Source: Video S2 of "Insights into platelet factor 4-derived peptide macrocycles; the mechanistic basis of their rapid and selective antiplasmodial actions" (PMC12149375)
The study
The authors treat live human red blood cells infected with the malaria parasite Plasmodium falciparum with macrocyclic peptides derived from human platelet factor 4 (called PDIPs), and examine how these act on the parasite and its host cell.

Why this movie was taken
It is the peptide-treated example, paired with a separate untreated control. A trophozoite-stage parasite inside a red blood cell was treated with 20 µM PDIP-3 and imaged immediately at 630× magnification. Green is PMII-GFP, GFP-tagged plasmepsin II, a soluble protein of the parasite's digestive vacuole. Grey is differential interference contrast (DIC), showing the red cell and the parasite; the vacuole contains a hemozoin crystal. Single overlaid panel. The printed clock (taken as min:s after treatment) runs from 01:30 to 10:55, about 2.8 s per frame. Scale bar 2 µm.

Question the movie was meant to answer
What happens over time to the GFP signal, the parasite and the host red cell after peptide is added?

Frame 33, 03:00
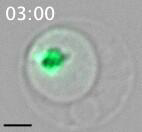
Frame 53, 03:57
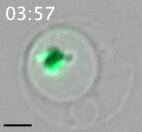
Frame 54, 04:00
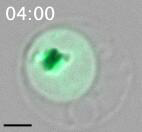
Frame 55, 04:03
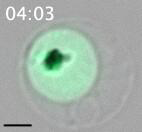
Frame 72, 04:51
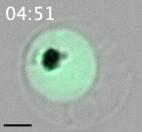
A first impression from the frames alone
The vacuole changes before it bursts: its lumen darkens over about 50 s and the crystals swing one or two frames before release. Seen: bright lumen above the crystals at 03:00-03:06 dims stepwise through 03:20, 03:37 and 03:54 while the lower crescent stays bright. The crystals then swing about 40 degrees by 03:57, and GFP fills the parasite by 04:00. Inference: this could be a prelude, such as a shrinking lumen, ion or water flux through early small lesions, outflow dragging the crystals, or a crystal edge stressing a weakened membrane. Crystals turning across the light path, bleaching and coincidence are live alternatives, since the crystals also turned earlier without rupture.

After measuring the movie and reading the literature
Pigment crystals swing just before vacuole bursts
In one malaria parasite treated with a platelet-derived peptide, the pigment crystals in its digestive sac began a clear swing about 3-6 seconds before the sac's green contents were seen to escape, but this was one event, and the slower dimming before it is probably bleaching, crystal movement and display clipping.

The test that would decide this, swings before rupture against swings at random in many treated cells, cannot be run: the paper supplies two release events, and the second does not show the pattern. What follows is one cell.

The malaria parasite keeps digestive enzymes and waste crystals in an acidic vacuole. Here a peptide makes it burst, and a green enzyme floods the parasite. The first reader saw the lumen darken for about 50 s, then the crystals swing just before release.

Both are in the pixels. The upper lobe is steady to about frame 36, then loses a quarter of its brightness by frame 52. The crystals turn 38 degrees between frames 51 and 53, the largest of 51 two-frame windows. Cytosol far from the vacuole shows no green above noise at frame 53 and a large rise at frame 54, so the turn leads by one to two frames, about 3-6 s.

The dimming needs no special cause. Early clipping hides bleaching and makes the lower crescent look constant, though it also fades by about 17%. The crystals moved over the fading lobe, yet vacated tiles dimmed too, so a general loss is present. Of 60 overlapping control windows, 58% fade faster without rupture, and 0 of 1 other treated movies dims first. Against this, the slope does change near frame 38 in unclipped pixels. No green appeared outside, the area did not shrink, and a proton leak should have brightened the signal; total signal instead rises 2.6-fold at release. Dequenching is my inference for that rise.

The swing is harder to dismiss but remains weak. It runs into the release, after which the crystals almost stop, as they also do in the other treated movie. But I ranked it after seeing it. Untreated crystals turn as far in 1 of 20 to 5 of 47 well-defined windows, and 23 of 110 with a loose filter, without rupture. The other treated movie shows no extra movement before release, though angle could not be tracked there. I rate a link and coincidence about equally likely; cause and mechanism are untested.

The paper reports the release and attributes control fading to bleaching; I found no crystal tracking or prelude in the passages or in Figs 4-6, and Fig. 4b skips the swing frame. The nearest paper I opened is the source itself; a key permeabilisation paper could not be opened.

Verdict: a real observation, with dimming that is probably ordinary and a swing that is a single-cell lead. The authors counted 58 PDIP-1-treated parasites (Fig. 6c); tracking crystals in those recordings could settle it.

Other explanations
Coincidence of ordinary crystal motion with rupture: about 45%, as likely as a link. For: control counts above and similar swings at the start of this movie (38 deg over frames 1-5). Against: this cell was otherwise calmer. 
Shift of focus or of the whole vacuole producing an apparent turn: about 10%; background and parasite DIC levels were steady, but vacuole focus was not tested alone. 
For the dimming: proton leak, about 5%; alkalinisation should brighten acid-quenched GFP (established knowledge), whereas signal fell, then rose 2.6-fold at release. GFP leaking through small lesions, about 5%; far cytosol did not rise. Shrinking lumen, about 5%; area did not shrink. Remainder: focus. 
Delay between DIC and GFP exposures within a frame could shorten the lead; the turn starts two frames before cytosolic GFP, so is unlikely to remove it. 
Crystal edge piercing the membrane: untested.

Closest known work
Nearest opened: PMC12149375 (source): the same cell and release, without crystal tracking or pre-release analysis. What is left as new is only the timing of one crystal turn relative to GFP release. 
PMC8794586 (review of vacuole methods, opened at passages): drug-induced vacuole permeabilisation, citing Ch'ng 2011; no crystal swing in the passages returned. 
PMC3219093 (Ch'ng 2011): tried, not in the open collection, not read. 
PMC3464159 and PMC3374814 (opened by keyword only): nothing on crystal motion before rupture. 
PMC12871838 (not opened; search abstract): lysosome rupture by internal amyloid through mechanical stress; a related idea in another system. 
That hemozoin tumbles in live vacuoles and stops when they are compromised is recalled, not retrieved here.

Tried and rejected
Crystal angle by simple thresholding, replaced by darkness-weighted moments. The unfiltered control exaggerated turning because round silhouettes lack an axis; the count depends strongly on the filter, so a range is given. Early trace of GFP in far cytosol at frame 53: none. My earlier statement that cytosolic GFP rose 'about 4-fold or more' at f54 in every sector was too strong; it is about 3- to 10-fold. Shading by crystals as the whole cause of dimming: rejected. Proton leak as its cause: rejected by sign. A calmer crystal in the treated cell than in the control (3.9 versus 9.9 deg per frame) rests on one cell each. S3 frame-to-frame correlation stays at 0.79-0.90 before release, drops only at release (0.54), and may miss a small turn. Blocky compressed colour limits any search for a local plume.

